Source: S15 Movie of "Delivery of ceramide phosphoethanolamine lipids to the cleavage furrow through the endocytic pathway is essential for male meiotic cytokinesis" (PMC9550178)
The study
The authors study ceramide phosphoethanolamine (CPE), the fly analog of sphingomyelin, in Drosophila testis. They release cysts of spermatocytes from dissected testes into insect culture medium, film them live as they go through meiosis, and test the roles of CPE and of several Rab GTPases.

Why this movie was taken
It is one of a set comparing spermatocytes of different Rab backgrounds with wild type. These spermatocytes are rab35 mutant. They were treated with PlyA2-mCherry, a purified mushroom-derived protein that binds CPE, fused to mCherry; it is the only marker, shown in orange. Single panel, spinning disk confocal. The general methods give z stacks of about 80 slices, 0.5 µm apart, every 2 min; whether a single slice or a projection is shown is not stated. The printed clock runs from 0 to about 1 h 34 min over 48 frames, about 2 min apart. Scale bar 4 µm.

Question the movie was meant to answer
In spermatocytes without Rab35, where is the CPE label over time, and what do the cells do during meiosis?

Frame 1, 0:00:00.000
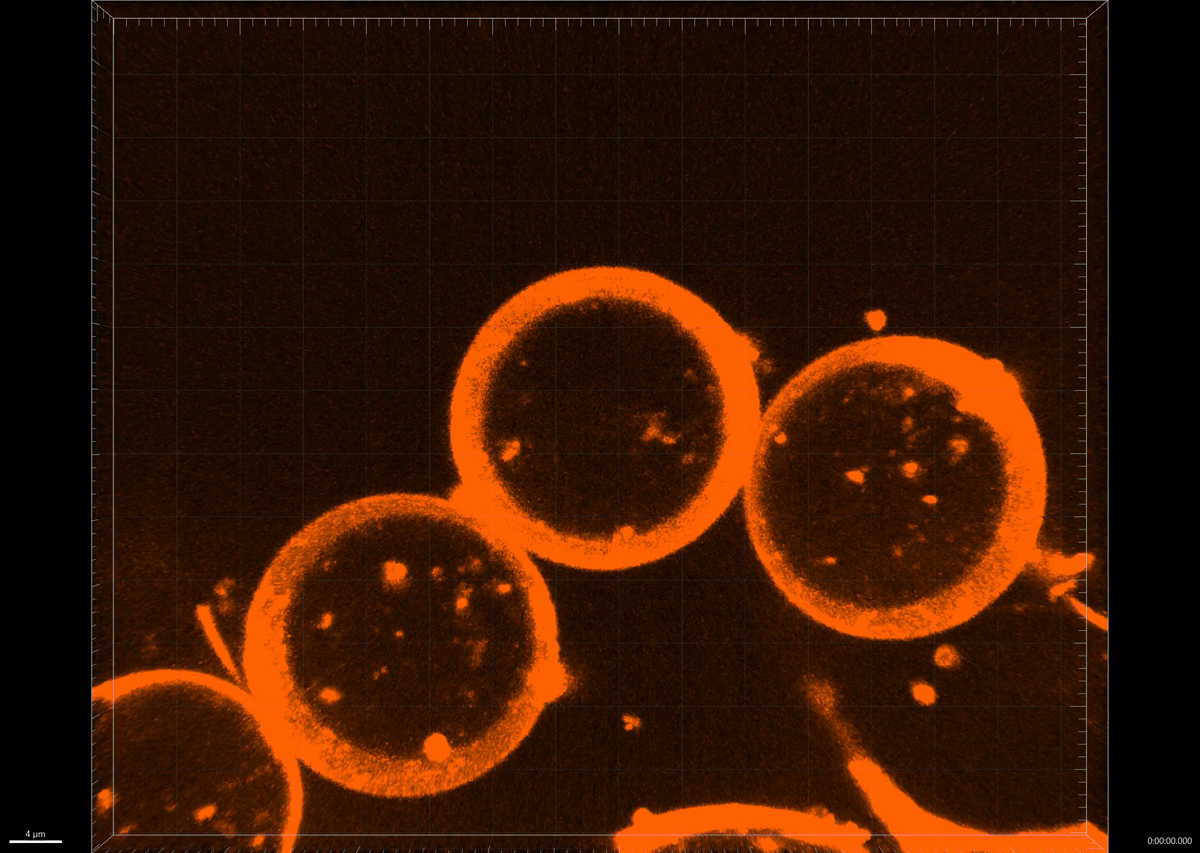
These are isolated Drosophila spermatocytes, large germ cells that divide in synchronized cysts through two meiotic divisions. At each division an actomyosin ring constricts the cell while membrane is added to the furrow. Cytokinesis normally stays incomplete, and ring canals keep the sister cells connected. CPE, the fly's counterpart of sphingomyelin, is thought to lie mainly in the outer leaflet of the plasma membrane. PlyA2-mCherry added from outside should therefore bind it at the surface and follow it inward by endocytosis. In other cells Rab35 helps return endocytosed cargo to the surface and supports late cytokinesis. The movie asks where CPE goes, and whether division succeeds, when Rab35 is missing.

At this moment the cells are still undivided: the three complete ones are round, about 23 µm across, with no furrow or elongation. This fits a stage before anaphase, but without a chromosome or spindle marker the exact stage is uncertain. PlyA2 strongly marks each plasma membrane; saturation and optical blur make that rim far thicker than a real membrane. Scattered puncta inside are probably endosomes carrying CPE, so some uptake seems to occur without Rab35. They are fewer in the middle cell and show no obvious gathering at a division site.

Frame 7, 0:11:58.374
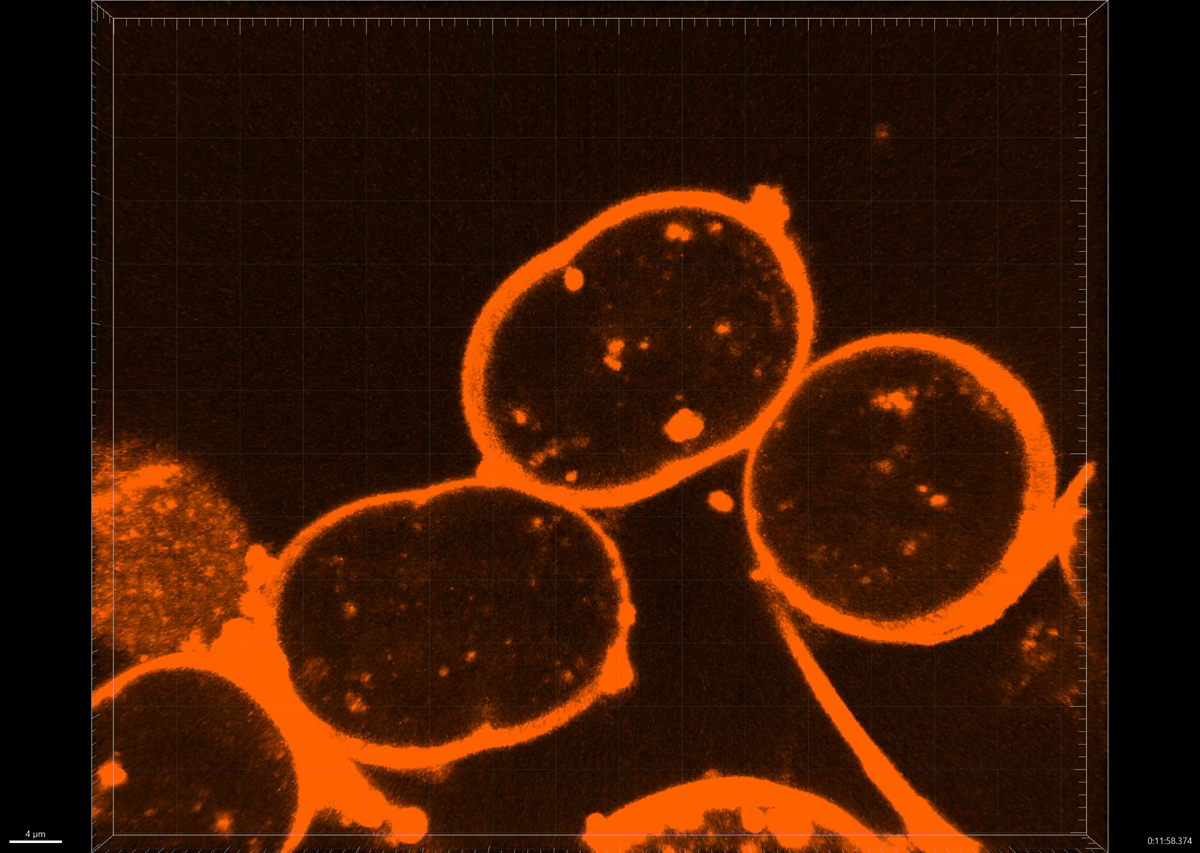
Two of the three complete spermatocytes have entered anaphase-like elongation and started to furrow, so Rab35 is not needed to begin cytokinesis. Both stay round for about 6 min, then lengthen from roughly 23 to 27–30 µm and dip slightly inward on opposite sides of the midzone. Spindle elongation and early actomyosin ring contraction would explain this, though neither is labelled. Their near-simultaneous timing suggests a shared cyst; the third cell stays round, so it is either later or not dividing.

CPE remains continuous around the surface. The PlyA2 rim narrows by about a third to a half in all three cells, including the one that stays round (about 3.6 to 2.5 µm there). Spreading of membrane during elongation therefore cannot be the main reason; uptake or loss of label, bleaching and a changed optical section are all possible. In the upper dividing cell, a large CPE-positive body and a smaller one, both first attached to the membrane near the forming furrow, now lie just inside it. This suggests internalization there, though membrane folds entering or leaving the imaged plane could look similar.

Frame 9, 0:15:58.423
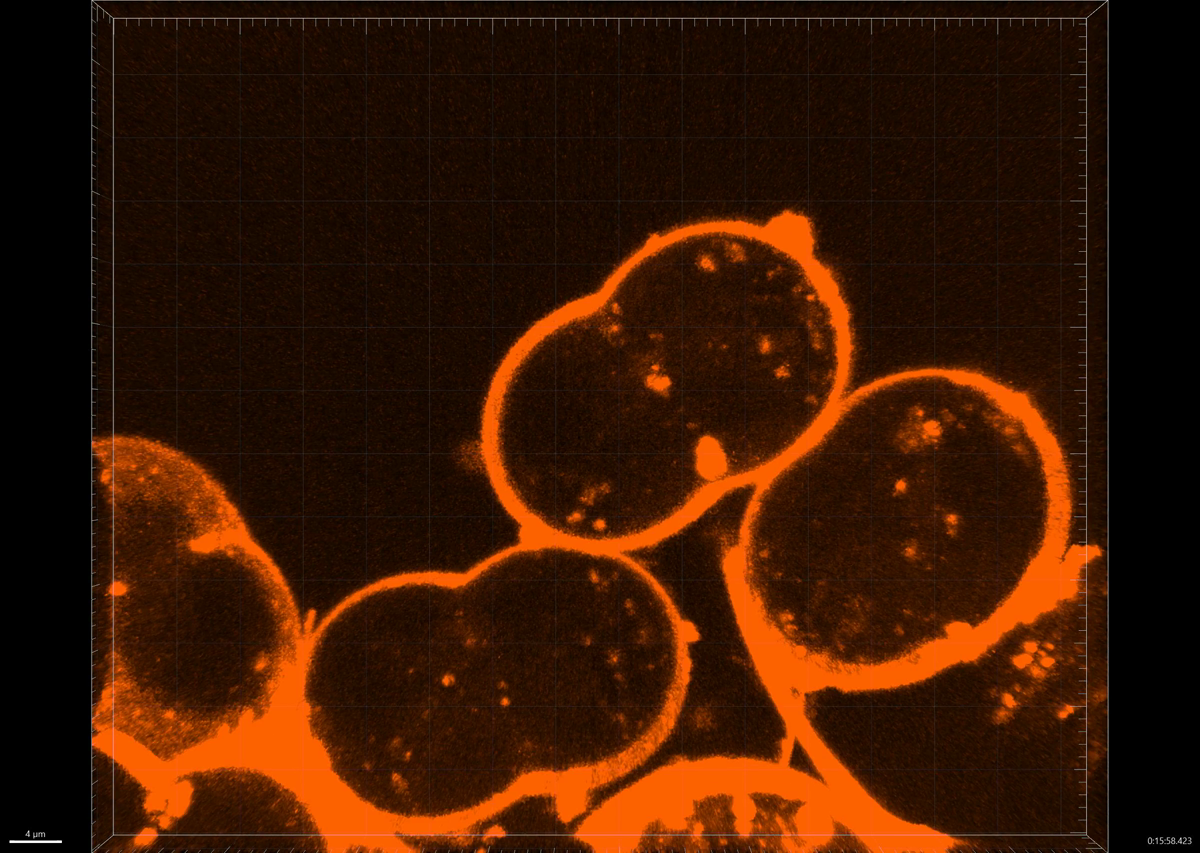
Both dividing spermatocytes keep constricting, so without Rab35 the furrow not only starts but goes on closing. Over 4 min the waist narrows from roughly 18 to 17 µm in the upper cell and to 16 µm in the lower one, while the shallow dips become clear notches. An actomyosin ring probably provides the force. The third cell, round before, now looks slightly elongated but has no clear furrow; it may be entering anaphase a few minutes later.

PlyA2 still outlines each furrow continuously, with no obvious enrichment over the poles. Most CPE puncta lie in the two future daughter halves, with only a few at the midzone, so endosomes do not visibly converge on the furrow yet.

The large CPE body in the upper cell now touches the furrow membrane again, and the smaller one also rejoined it before disappearing from view. That weakens the earlier suggestion of internalization; both may be surface folds connected outside this plane.

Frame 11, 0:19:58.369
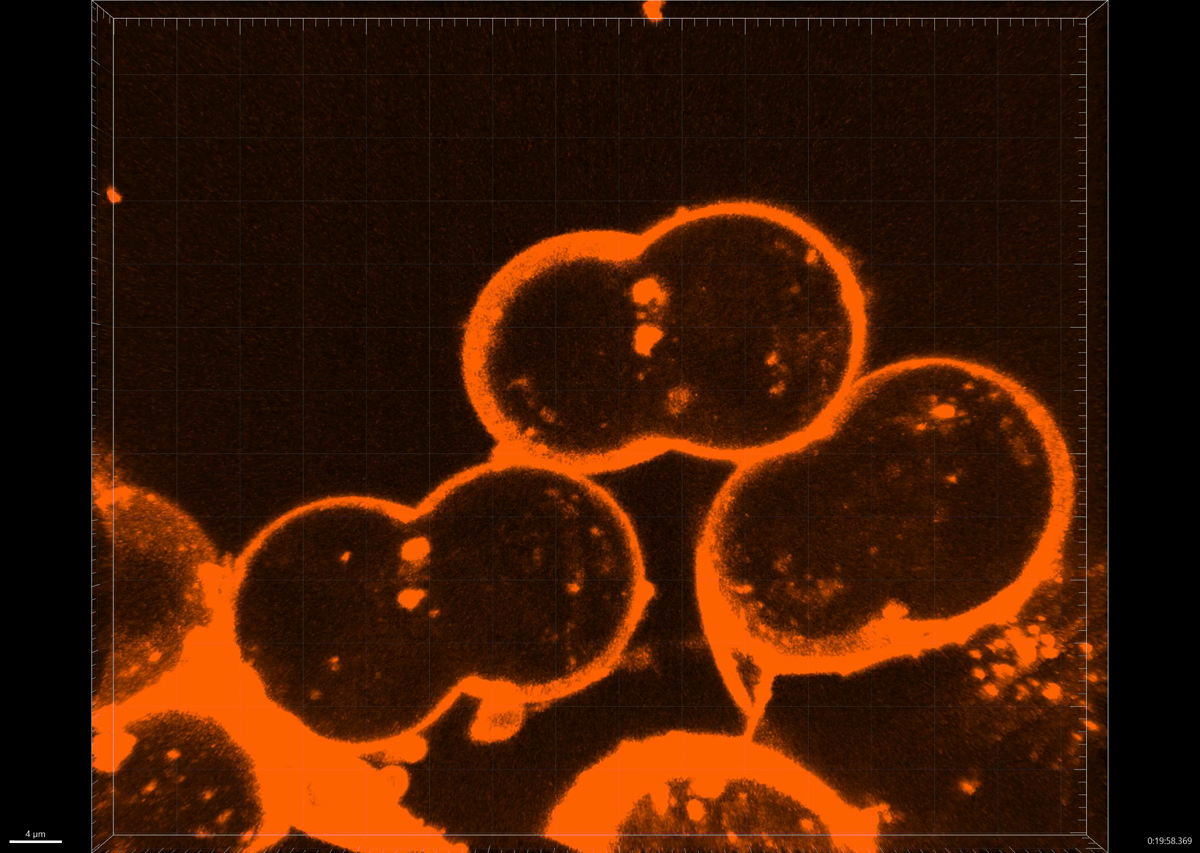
Both furrowing spermatocytes now gather large CPE-positive bodies at the division plane while constriction continues, so neither process strictly requires Rab35. Their waists narrow to about 15 µm in the upper cell and 13–14 µm in the lower one. In the upper cell, small puncta near one side of the furrow are replaced by a large body, a central body persists, and together they line up across the midzone. In the lower cell, one large body appears below the furrow, then two. This updates the earlier note that endosomes were not converging there.

Endosomes could be moving along midzone microtubules and clustering or fusing, perhaps as a membrane supply for the furrow. However, infoldings of the furrow surface crossing this plane could look similar, and fusion with the membrane is not seen. The upper cell's earlier large body separates from the furrow again and fades, so its connection remains unresolved.

The third cell has lengthened further, with puncta mainly toward its two ends, supporting a later anaphase.

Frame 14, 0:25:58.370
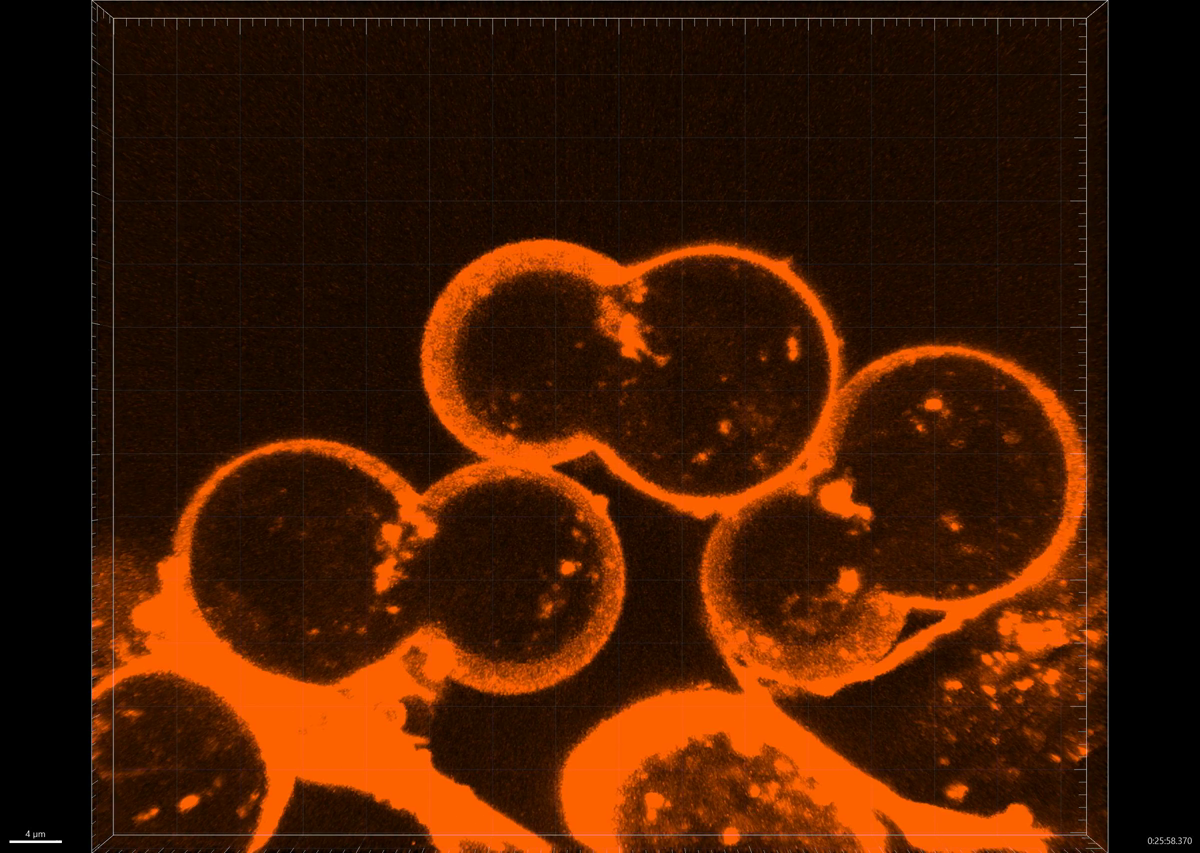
All three spermatocytes are now in cytokinesis, confirming that the third was simply later and that losing Rab35 does not prevent ring closure up to this point. The third cell furrows quickly, going from a slightly elongated outline to clear notches in about 4 min, and its waist is now near 12 µm. The upper cell has reached about 13 µm and the lower-left one about 11 µm. The third cell's apparent catch-up and unequal halves may partly reflect a tilted division axis.

As the third cell constricts, large CPE-positive bodies appear beside both sides of its furrow, and one now touches the membrane. In the other two cells, discrete bodies move to one side of the furrow and become irregular, multi-lobed clusters touching it. This repetition in step with furrowing favours coordinated endosome delivery over chance folds, although ingressing membrane folds remain possible. Contact is visible; fusion is not. Other CPE puncta stay in the daughter halves, so only part of the internal pool gathers at the midzone.

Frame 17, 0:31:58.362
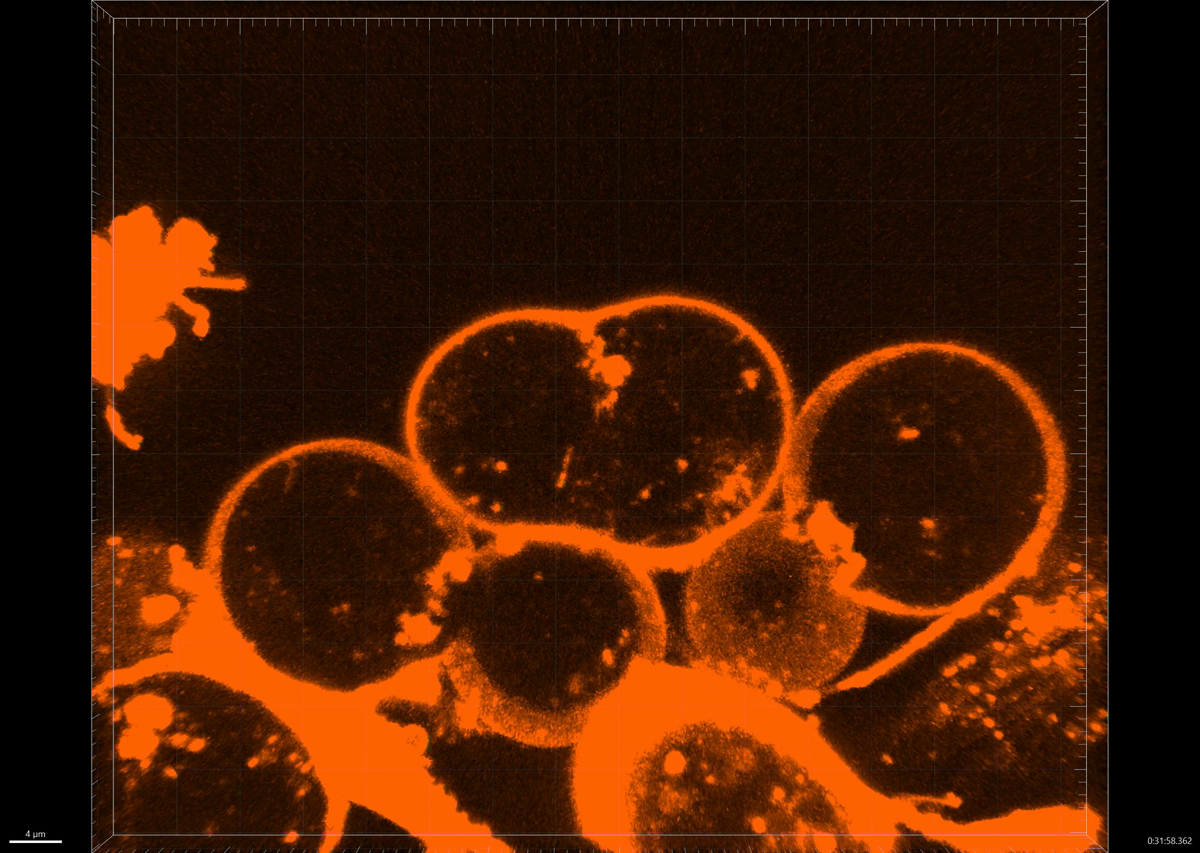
The first sign of failed cytokinesis appears: the upper spermatocyte's furrow narrows to about 10 µm by 0:28, is still that narrow at 0:30, then reopens to about 16 µm within a single 2 min interval. One notch disappears and the two halves become a single oval. The cell moves during this time, so a shifted optical section may contribute, but a ring that was still closing should not give so wide a waist. The furrow was probably regressing, perhaps because its ring lost its membrane anchorage. The other two cells are still constricting, to about 7–8 µm and 6 µm, so failure is not yet general.

CPE bodies still reach the division plane. In the two constricting cells, they now form a chain across most of the opening; in the upper cell, a cluster stays beside the remaining notch. CPE gathering alone therefore does not hold a furrow. A second set of puncta collects near the outer pole of the upper cell's larger half, so part of the endosome pool is sorted away from the midzone. One guess is that, without Rab35, endosomes arrive but fuse poorly with the furrow membrane; fusion itself cannot be judged here.

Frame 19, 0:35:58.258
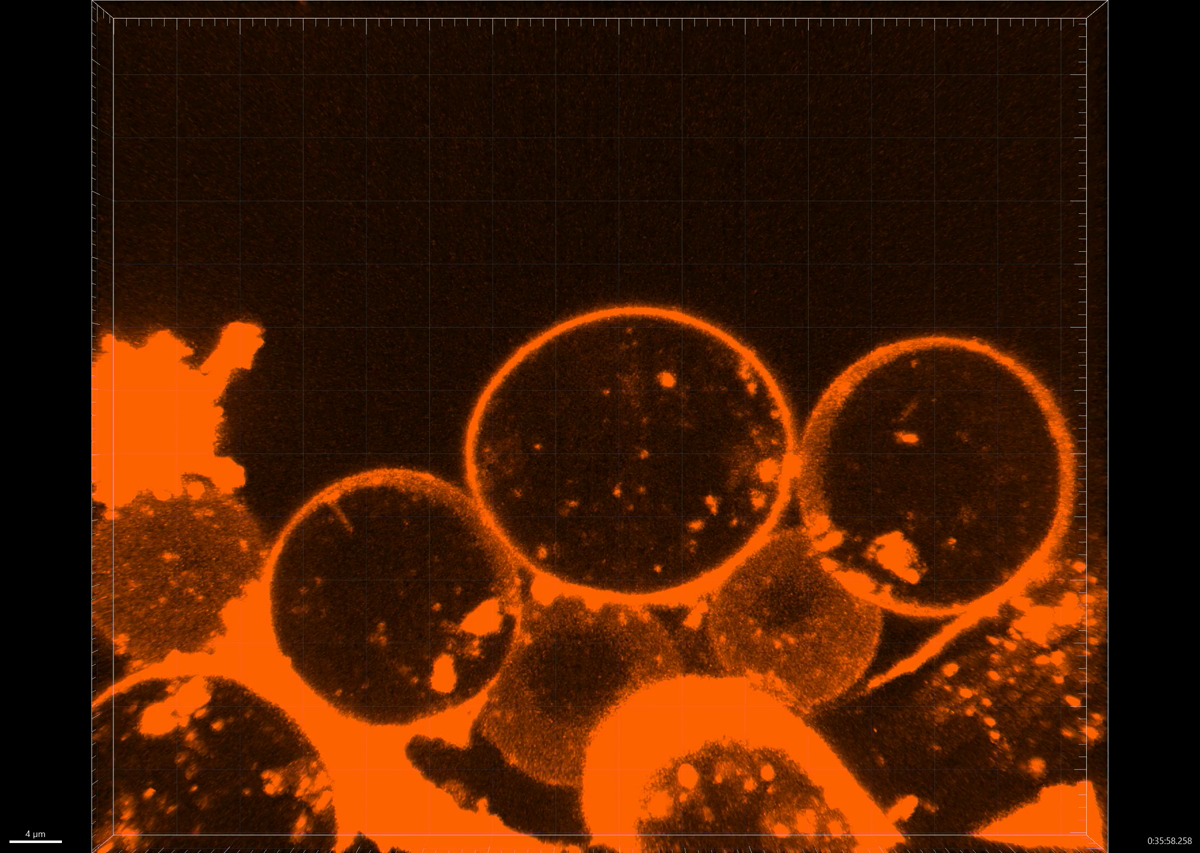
The upper spermatocyte has now lost its furrow completely, so here, without Rab35, cytokinesis starts but fails. Its last notch disappears within 2 min, and its length shrinks from about 29 to 26 and then 24–25 µm, with a height near 22 µm. That is close to the size of an undivided cell, so this is unlikely to be one daughter or just a shifted section. Cortical tension probably rounds the cell once its ring no longer holds the membrane.

As the notch goes, the CPE cluster beside it disperses and a dense CPE mass about 5 µm long appears at the former outer pole, against the cortex; 2 min later it thins to puncta. The right cell shows a similar polar cluster at 0:34 while still divided, together with bodies near its division plane. Polar gathering therefore does not need furrow loss; it fits endosomes drawn toward spindle-pole centrosomes, which are not labelled. Its rapid coming and going may be partly a change of plane.

The other two cells cannot yet be scored, because one half of each now lies largely outside this plane. In each visible half, the CPE chain has given way to large bodies a few micrometres inside the cytoplasm. They may be retreating from the furrow unfused, but the change in plane could also explain this.

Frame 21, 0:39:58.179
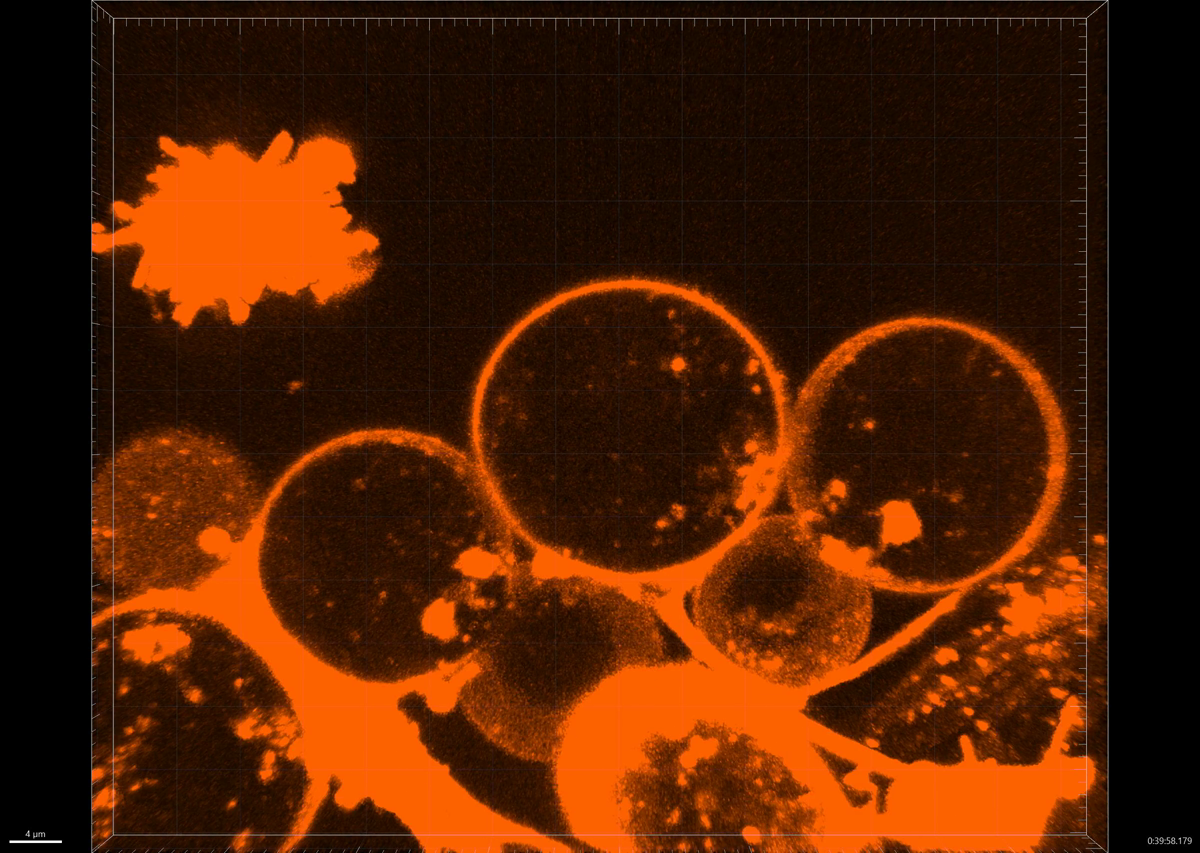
The upper spermatocyte settles into its failed state: it keeps rounding, from about 25 to 24 µm long at an unchanged height near 22 µm, and makes no new furrow. Without Rab35 this cell does not recover from regression, at least so far. If chromosomes had already separated, it probably now holds both sets, though no DNA marker shows this. Its CPE puncta thin out in the centre and gather in a loose cluster at the cortex facing the right-hand cell. A dense mass already stood at this former pole at 0:34, while the cell was still elongated, so the group is more likely a polar pool, perhaps around a centrosome, than a remnant of the midzone.

In the left cell, two large CPE bodies persist near the boundary with the pale neighbouring profile, probably its other half, so they are not clearly retreating. The right cell's body is less stable: puncta replace it and a cluster reappears at the far pole where one stood at 0:34, then a compact body returns near the division plane. That fits two pools, polar and midzone, passing through the plane in turn. Neither division can be scored yet.

